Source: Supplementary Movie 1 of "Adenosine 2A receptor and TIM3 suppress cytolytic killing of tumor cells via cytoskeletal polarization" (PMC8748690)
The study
The authors ask whether the adenosine 2A receptor and the inhibitory receptor TIM3 act directly on the encounter between cytotoxic CD8+ T cells and tumour cells. They use mouse Renca kidney carcinoma cells and T cells from CL4 mice, whose T cell receptor recognises an influenza haemagglutinin (HA) peptide. T cells are either primed in culture or recovered from tumours of treated or control mice, then filmed with target cells.

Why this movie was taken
It is an example for the live-imaging analysis of T cell shape. A CL4 T cell is filmed with Renca cells loaded with HA peptide, in transmitted light (differential interference contrast, grey, no fluorescent marker), 40x objective, 37 °C. The methods give one image every 10 s; the interval of this 21-frame clip is not stated separately, and no clock or scale bar is visible. Not stated for this clip: whether the T cell came from culture or a tumour, and any drug treatment. The cells are not labelled; the green strip at the right edge is not explained.

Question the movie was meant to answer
How do the shape and outline of a T cell behave over time when it meets a tumour target cell?

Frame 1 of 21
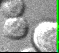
A cytotoxic CD8+ T cell is about to be tested on how it shapes itself around a tumour cell it can recognise. Its CL4 receptor binds the HA peptide presented by MHC class I on the Renca cell. In other work on cytotoxic T cells, that binding, helped by the integrin LFA-1, drives actin outward into a flat lamella that spreads over the target. The actin then clears from the centre, the centrosome moves up, and perforin and granzyme are released there. A stable synapse keeps its edge against the target, whereas a failing one tends to throw out protrusions away from the interface or slide off. A2A and TIM3 signalling may shift that balance, and outline alone can report it.

At the start, no synapse is visible between the two likely partners. The smaller, compact cell in the middle is probably the T cell, and the larger, partly cropped one beside it probably the Renca cell, judged by size because neither is labelled. A strip of open medium separates them, and the smaller cell is nearly round, with no lamella or uropod, so it is not visibly polarised toward the target. It does abut another cell on its far side, whose identity is uncertain, so an existing contact there cannot be excluded.

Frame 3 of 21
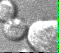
The probable T cell has come up against the probable Renca cell, the first encounter in this clip at which its receptor can sample HA peptide on this target. The authors' description of the movie places cell coupling here. The first two frames are the same image, so the strip of medium closes between two successive images with no real pause beforehand. The target and the far-side neighbour both shift the same way relative to the T cell, by roughly a fifth and a third of its diameter. If the view is centred on the T cell, it has crawled toward the target; medium flow moving loosely attached cells could also do this.

The T cell's near border now runs into the target's edge over a short stretch, although edge shading hides whether the membranes truly touch. The cell stays nearly round, without a broad flattened interface, so the shape shows early adhesion rather than a spread synapse. In related work a tight couple is one whose interface becomes as wide as the T cell (PMC12207883), which is not yet visible. On its far side, two rounded swellings have appeared, perhaps actin ruffles or membrane blebs. The T cell still borders its other neighbour there, whose position against it has changed, arguing against a fixed contact.

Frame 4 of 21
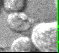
The T cell is changing shape without building a broad synapse. It goes from nearly round to oval, and the swellings on its far side become distinct lobes separated by notches. A smaller projection now points toward the tumour cell's upper shoulder. DIC shading brightens that side of every cell, but not the notches, so these are probably real blebs or ruffles, driven by cortical contraction or local actin assembly.

The probable contact has moved or loosened. Open medium now separates most of the T cell's flank from the Renca cell, leaving at most a narrow touch near the projection. That fits weak adhesion or scanning better than an anchored lamella.

The T cell, its far-side neighbour and another rounded cell that has come into view all shift roughly the same way relative to the Renca cell. This weakens the earlier crawling interpretation: flow, or movement of the target itself, could account for much of the displacement, though not for the T cell's new outline.

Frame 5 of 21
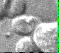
The T cell is now pressing a broader front against the probable Renca cell, the first sign here that the encounter may be progressing from scanning toward a spread contact. The narrow projection of the last frame is gone. In its place a rounded front leans on the tumour cell's upper shoulder, and the medium along that flank has closed over about a third of the T cell's diameter. Actin assembly filling in behind the projection would produce this, perhaps after receptor and LFA-1 engagement, but shape alone cannot show signalling, and part of the overlap may lie above or below the target.

The lobes on the far side have largely merged into a smoother edge, with one notch left, so those protrusions were short-lived, as expected of blebs or ruffles. The T cell is longer toward its target. The other rounded cell also shifts toward the Renca cell, so passive drift may have helped close the gap, though it would not explain the reshaped front.

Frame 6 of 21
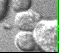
The T cell is widening its contact with the Renca cell while its cortex stays restless. Its flank now follows the target's curve from the lower corner up onto the shoulder, over nearly half a T cell diameter, where medium previously separated the lower part. At the upper end of this interface a ruffled lobe, set off by a groove, reaches out above the shoulder, and part of it points past the target into open medium. That fits an off-interface lamella better than an edge spreading on the target, and the authors' description of this movie places off-interface lamellae at this end. In related T cell and tumour cell couples, such lamellae form sooner when the contact is poorly maintained (PMC12207883). Local actin assembly would drive one, perhaps because the synapse has not confined protrusion to its own rim. A second, pointed projection beside the far-side neighbour is also away from the target, and the previous notch is no longer recognisable.

The T cell's lower border has flattened where the other rounded cell has moved up against it. That cell, perhaps another T cell, also abuts the Renca cell, so crowding could be pushing the T cell onto its target. The broader contact therefore supports progress beyond scanning, but does not establish a stable synapse.

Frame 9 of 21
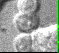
The T cell withdraws its protrusions and rounds up while still bordering the Renca cell, so the lobe above the target's shoulder did not mature into a lasting lamella. That lobe breaks up first, and a groove appears between it and the target. The outline then smooths, and the pointed projection beside the far-side neighbour blunts and disappears. Loss of actin-driven protrusion, with cortical tension restoring a round shape, would explain this.

The Renca cell changes as well. In the last step its rounded shoulder becomes a straight slope, dropping by about a fifth of a T cell diameter, while the T cell itself hardly moves. The target may have spread, rolled or been pulled on by its neighbours, and a focus change could add to the effect. The T cell's border still spans roughly a third of its diameter, but it now lies on this upper face. Its front stays convex, which suggests retained adhesion more than a tightly spread synapse. The far-side neighbour also jumps to a new position against the T cell, so passive movement remains possible.

The other rounded cell now has a straighter, longer border with the Renca cell. If it is a T cell, this could be a second synapse, though packing could also flatten it.

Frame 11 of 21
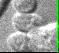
The T cell repolarises and extends again along the Renca cell's upper face, so the rounding up was a pause, not disengagement. First a small tip pushes out just above the target's shoulder, with a dark notch beneath it. The tip then becomes a broad, blunt lobe set off from the cell body by an oblique groove, and the T cell goes from nearly round to elongated. Renewed local actin assembly would explain this, though a contraction-driven bleb could also enlarge this fast.

Behind the lobe, the T cell's border with the target lengthens to nearly half its own length, and the sharp edge between them becomes indistinct. That suggests close apposition or overlap, but the contrast of neighbouring cells changes too, so a focus shift may contribute. The lobe's tip still stands partly free above the target, as the earlier lobe did, so this looks like repeated probing from a retained contact rather than a settled synapse.

The other rounded cell's straight border with the target also blurs, weakening the case for a second synapse there.

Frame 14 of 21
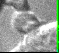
The T cell is now holding the Renca cell with a flatter, broader front, the best evidence yet for an adhesive contact. Its blunt lobe first flattens and fades, then the front becomes a wedge whose lower side runs nearly straight along the target for over half the T cell's diameter. A thin projection continues past the wedge tip along the target's shoulder. Actin-driven spreading, probably with LFA-1 adhesion, would explain this better than a bleb, which stays rounded. The oblique internal folds could be ruffles or overlap with the target, so the membrane boundary remains uncertain.

The other rounded cell drops away in the last two steps, exposing the T cell's lower border and the target's flank, while the T cell and target stay together. Crowding by that cell, suggested earlier, is therefore not needed to maintain the contact, and its own supposed synapse looks unlikely. The far-side neighbour also shifts but still borders the T cell. Whether this wedge lasts is untested.

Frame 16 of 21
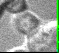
The T cell gives up its wedge but keeps hold of the Renca cell, so the contact outlasts the protrusion that seemed to build it. In one step the pointed front and its internal folds give way to a smooth, convex edge. Only a faint smudge lies above the target's shoulder where the thin projection had been, and it then disappears. Actin disassembly with cortical tension would pull the front in this quickly, so the wedge was probably a transient ruffle rather than a maturing lamella, weakening the previous reading.

The T cell then fits against the target again, its flank merging with the target's face over more than half its diameter and tapering into the lower corner. Renewed spreading is possible, but overlap or a focus change could blur this border too. No new off-interface protrusion appears. The far-side neighbour rounds up and settles against the T cell, whose edge there follows it, so its more angular outline may partly reflect packing.

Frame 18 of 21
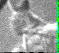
The T cell pushes out again along the Renca cell, its lower border now lying against the target along a front nearly as long as its own diameter, the broadest apposition so far. The smooth edge does not hold. In one step a blunt lobe reaches about a third of a cell diameter out from the upper end of the interface, standing above the target's shoulder and leaving a saddle in the free border behind it. The saddle then fills and the lobe tapers into a wedge lying down onto the target. Fast actin assembly fits better than a bleb, which would stay rounded; integrin adhesion may then catch the new edge. This end of the interface is where the authors' description places off-interface lamellae, and the raised lobe fits that better than the later, lowered wedge does. The protrusion is therefore recurrent, suggesting cycles of extension and retraction from a retained contact.

Folds and a blurred lower boundary suggest the T cell may partly overlie the target, so the interface length is uncertain. Its far flank becomes ragged, with one tiny spike, too slight to count as a second protrusion. The far-side neighbour shifts too, and its border with the T cell blurs. Delivery of lytic granules cannot be judged from shape.

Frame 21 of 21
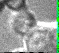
The T cell pulls its wedge back once more but keeps its grip on the Renca cell, completing a second cycle of wedge extension and retraction. The wedge lies along the target's shoulder for two more images, with only its tip drawing in slightly. It then collapses in one step by about a third of a cell diameter to a blunt, convex front, uncovering the shoulder. Loss of actin support or release of the leading-edge adhesion, with cortical tension rounding the cell, would explain such a sudden recoil after a pause.

The T cell still borders the target's upper corner over roughly half its diameter, though the blurred boundary leaves membrane contact unproven. Its far flank smooths and no new protrusion replaces the wedge, while the far-side neighbour shifts but stays against it.

Over the clip, the T cell keeps its contact but repeatedly protrudes from one end of it, the end where the authors describe off-interface lamellae, without settling into a lasting broad synapse. The target shows no obvious blebbing or collapse. That says little about killing, because in other cytotoxic T cells granules reach the synapse only after about 6 minutes (PMC4448150), longer than this clip at 10 s per image. Outline alone cannot tell whether inhibitory signalling makes the edge unstable.

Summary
A CL4 cytotoxic T cell tests a target by letting its receptor sample HA peptide on MHC class I. In other work, engagement with LFA-1 drives actin-based spreading, which supports a stable synapse and granule release. Here the probable T cell starts nearly round and apart from the probable Renca cell (frame 1, 0 s; times assume 10 s per frame, but frames 1 and 2 are the same image, so intervals from the start may be 10 s shorter). It comes up against the target at about 20 s, where the authors' description places coupling. It loosens at 30 s, when it also shifts about a third of its diameter along the target's flank toward the shoulder, and presses a broader front by 40 s. Flow or target movement may have helped bring them together.

From then on, the cells stay apposed while the T cell's front is rebuilt repeatedly. A lobe at 50 s is withdrawn by 80 s, a new lobe forms by 100 s and flattens into a wedge by 130 s, then collapses. A further lobe at 160 s becomes a second wedge by 170 s and retracts by 200 s. Actin turnover against cortical tension probably drives this. Killing is not evident, but the clip is shorter than the roughly 6 minutes granules take to reach the synapse in other cytotoxic T cells (PMC4448150).

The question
The T cell goes from round and separate (frame 1) to persistently apposed (frames 5–21), but its outline never settles. Lobes or wedges arise again and again at the upper end of the interface (frames 6, 11, 14, 17–18) and are drawn back to a convex front (frames 9, 16, 21). The authors' description places off-interface lamellae at this end without naming frames; the lobes standing free above the target (frames 6, 11, 17) fit best, the first about 30 s after coupling. In related couples, delay before such lamellae and absence of sliding over the target both mark stable maintenance (PMC12207883). By those measures this contact is held, since the T cell neither leaves nor travels round the target after frame 6, yet its polarity is poorly confined. Cell identities, true membrane contact and treatment are unknown, and one cell cannot show how A2A or TIM3 acts.

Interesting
First, the protrusions recur at the same end of the interface, and both growth (frames 16 to 17) and collapse (frames 20 to 21) can take place within one image, each over about a third of a cell diameter. In other cytotoxic T cells, actin projections become confined to the synapse rim within about 40 s of contact (PMC4448150), so these lobes could be rim lamellae that escape the target. I am fairly confident of the shape change, less so of the cause. Faster imaging with an F-actin reporter and LFA-1 or myosin inhibition would test it.

Second, the Renca cell's upper border changes from rounded to a straight slope in one step (frames 8 to 9) and is level and angular at the end (frame 21). The target may be spreading on the substrate or being deformed by its neighbours, although rotation or focus could contribute. My confidence is low to moderate. Membrane-labelled volumetric imaging, with Renca cells lacking HA peptide or T cells as controls, would separate these.

Third, the T cell repeatedly borders its far-side neighbour while engaging the target, and the recurring lobes form on the free edge between the two. If adhesive, this second contact could compete for polarity; crowding is equally plausible. My confidence is low. Labelling cell types and the centrosome, and comparing isolated pairs, would test it.

